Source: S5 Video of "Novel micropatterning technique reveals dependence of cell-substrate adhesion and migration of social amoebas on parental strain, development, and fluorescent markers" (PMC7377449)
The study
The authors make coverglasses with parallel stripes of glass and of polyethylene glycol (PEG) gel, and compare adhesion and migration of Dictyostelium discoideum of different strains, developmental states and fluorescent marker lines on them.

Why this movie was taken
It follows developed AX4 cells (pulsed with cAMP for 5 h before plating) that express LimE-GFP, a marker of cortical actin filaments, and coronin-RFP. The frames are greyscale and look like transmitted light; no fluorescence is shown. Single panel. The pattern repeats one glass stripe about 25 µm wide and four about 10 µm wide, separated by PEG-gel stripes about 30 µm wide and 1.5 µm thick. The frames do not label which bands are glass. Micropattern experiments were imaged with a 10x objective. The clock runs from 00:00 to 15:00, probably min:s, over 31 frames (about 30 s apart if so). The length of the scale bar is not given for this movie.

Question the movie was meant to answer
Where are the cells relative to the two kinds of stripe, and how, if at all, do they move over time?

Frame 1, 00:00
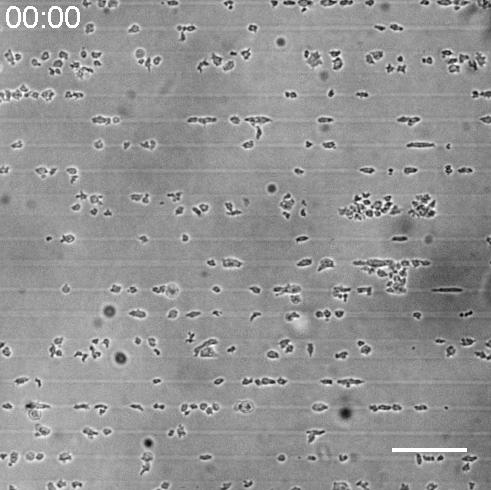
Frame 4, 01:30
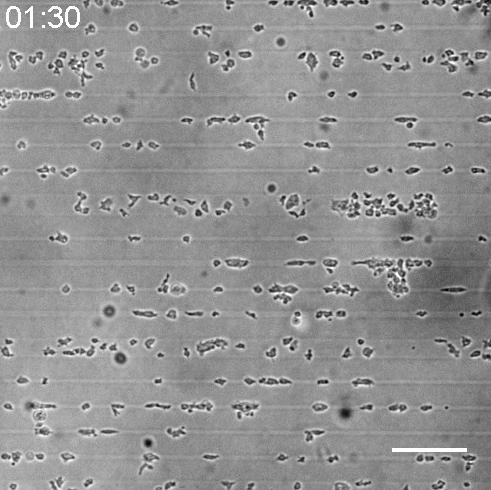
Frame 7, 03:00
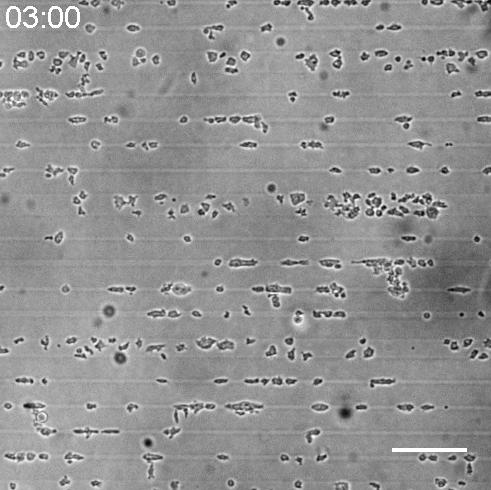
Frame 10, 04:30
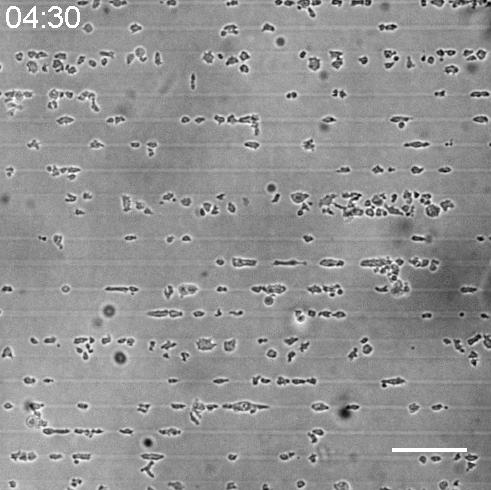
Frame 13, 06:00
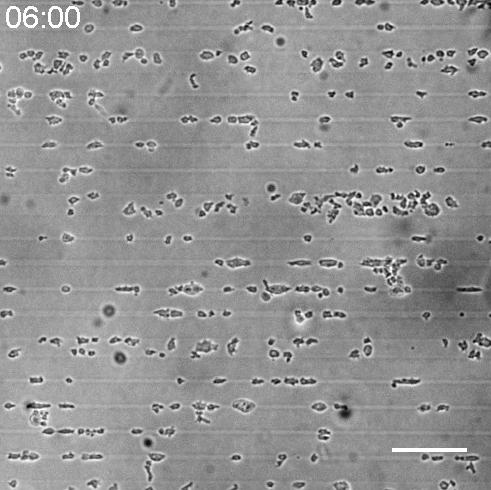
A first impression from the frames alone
Overhangs and crossings go almost all to the same side of the stripes. Seen: nearly every hanging cell or chain leaves its stripe on the same side (the lower side in the frames). This includes the chain from the wide stripe at 02:00-03:00, the group that then hangs off the receiving narrow stripe, the lone cell over PEG, the long thin chain, the swinging tethered cell, the hooked chain at 15:00 and the main bridge's free cells. The recorded crossings go the same way. Upward exceptions are few and short: a cell above a narrow file near 03:30-04:00 and a small peaked cluster after about 08:00. Known: symmetric stripes should give protrusions to both sides. Inference: a weak cross-stripe bias acts on cells with poor grip, such as slow medium flow, asymmetric gel edges or a chemical gradient. If it is flow, many PEG 'crossings' are partly passive: cells tethered by neighbours are swept over the gel and caught on the next glass. The notes treated these as traction and adhesion events and did not consider side. The bias is judged by eye, not counted.

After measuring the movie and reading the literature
Overhanging amoebae nearly all trail one way
In one 15-minute movie, amoebae that slip off glass stripes onto non-stick gel hang on the same side in 54 of 62 lasting cases, which suggests, but does not prove, that a slow unnoticed current carries some of them across the gel.

What is untested comes first: the cause. No bead, sealed-chamber or rotation test can be done on this file, no second striped movie exists among those listed, and my search for drifting debris found nothing usable and had no positive control.

What is seen is the side bias. Developed AX4 cells hold to glass and slip on PEG gel, so a cell that comes off a stripe hangs from a tail or neighbour. With nothing pushing, it should hang either way. With stripe edges taken from cell-free background and equal margins, 54 of 62 overhangs lasting three frames or more are on the lower side (93 of 119 of any length). The ratio rises with a stricter margin, from 6:1 to 11:1. It holds in all 31 frames and in 14 of 17 gaps, and in 74 of 99 events that begin after frame 1. It is weaker for brief events (39:18) and later in the movie (45:6, then 20:9 and 28:11), and 3 gaps lean slightly upward. Clumps persist, so events are not fully independent.

For a passive pull, the 'lone cell over PEG' is moored at the wide stripe's lower edge for about nine minutes with its body below. Three cells appear to drop 28, 41 and 56 µm in one interval, one right across a glass stripe to hang under the next: 56-112 µm/min, against 14±3 µm/min for AX2 on PEG. These three were found by following hanging cells, and identity is inferred.

Against, or not for: pooled steps over PEG show no net drift, although linking could not see jumps, and cells drift slightly rightward along stripes, which cross-stripe flow does not explain and a gradient might. Adherent cells on wide stripes do not go down, which speaks against a simple downward lure, but 20 tracks do not establish upward creep. One bridge pulled back up.

I put weak flow at 60%, gradient 15%, tilt 10%. Fig 3B, the same strain, shows overhangs on both sides by eye. The paper reports only that crossings are rare. The nearest opened work has poorly adhering mutants moving with imposed flow. What is left as new is a counted one-sided bias in one movie, and a caution that some crossings here may not be traction on PEG.

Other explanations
1. Chemical gradient or cell-group attraction, about 15%. For: developed cells chemotax; the rightward drift along stripes. Against: adherent wide-stripe cells do not go down (pooled -0.086±0.031 px/frame, slightly up; 20 tracks -0.17, 95% -0.36 to +0.02); jumps faster than crawling.
2. Tilted stage/gravity, about 10%. Same signature as flow; not separable here.
3. Asymmetric gel edges, about 8%. For: background dark lines uneven at some stripes. Against: does not give jumps or bodies trailing over open gel.
4. Clumping inherited from plating plus chance, about 5%. For: clumps persist and bias is strongest early (45:6). Against: 74:25 among events starting after frame 1.
5. Imaging or segmentation artefact, about 2%. Against: same margins, cell-independent centres, stronger ratio with larger margin, visible by eye.

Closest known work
Nearest opened: PMC11592243 (opened): adhesion-defective phg2 cells move mainly along imposed flow, wild type nearly indifferent. Same: poor grip means carried with flow. Differs: imposed flow, mutation instead of PEG, no stripes. Left as new: a counted one-sided overhang on glass/PEG stripes with no declared flow.
PMC8415421 (opened): wild type migrates upstream at 6 and 12 dyn/cm2, loses direction and starts detaching by 17.
PMC7377449 (opened, source): reports crossings are rare, not their side.
Abstract openings only: PMC4172474, adhesion falls at least 10-fold in 6 h of development; PMC5874059, flow carries cAMP while attached cells stay; PMC3919814, PKD2 in rheotaxis.

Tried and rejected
Moving debris as flow tracer: only halo residue, no positive control. Pooled steps over PEG: no net drift. Chain-tip tracker in fixed windows: contaminated by neighbours; only the lone cell used, and its window too was contaminated or empty after frame 21. Apparent upward crossing near x=289, frames 28-31: a wide-stripe cluster peak plus a cell arriving from above. Upstream creep: not established. Chemical gradient: not excluded, given the rightward drift along stripes.

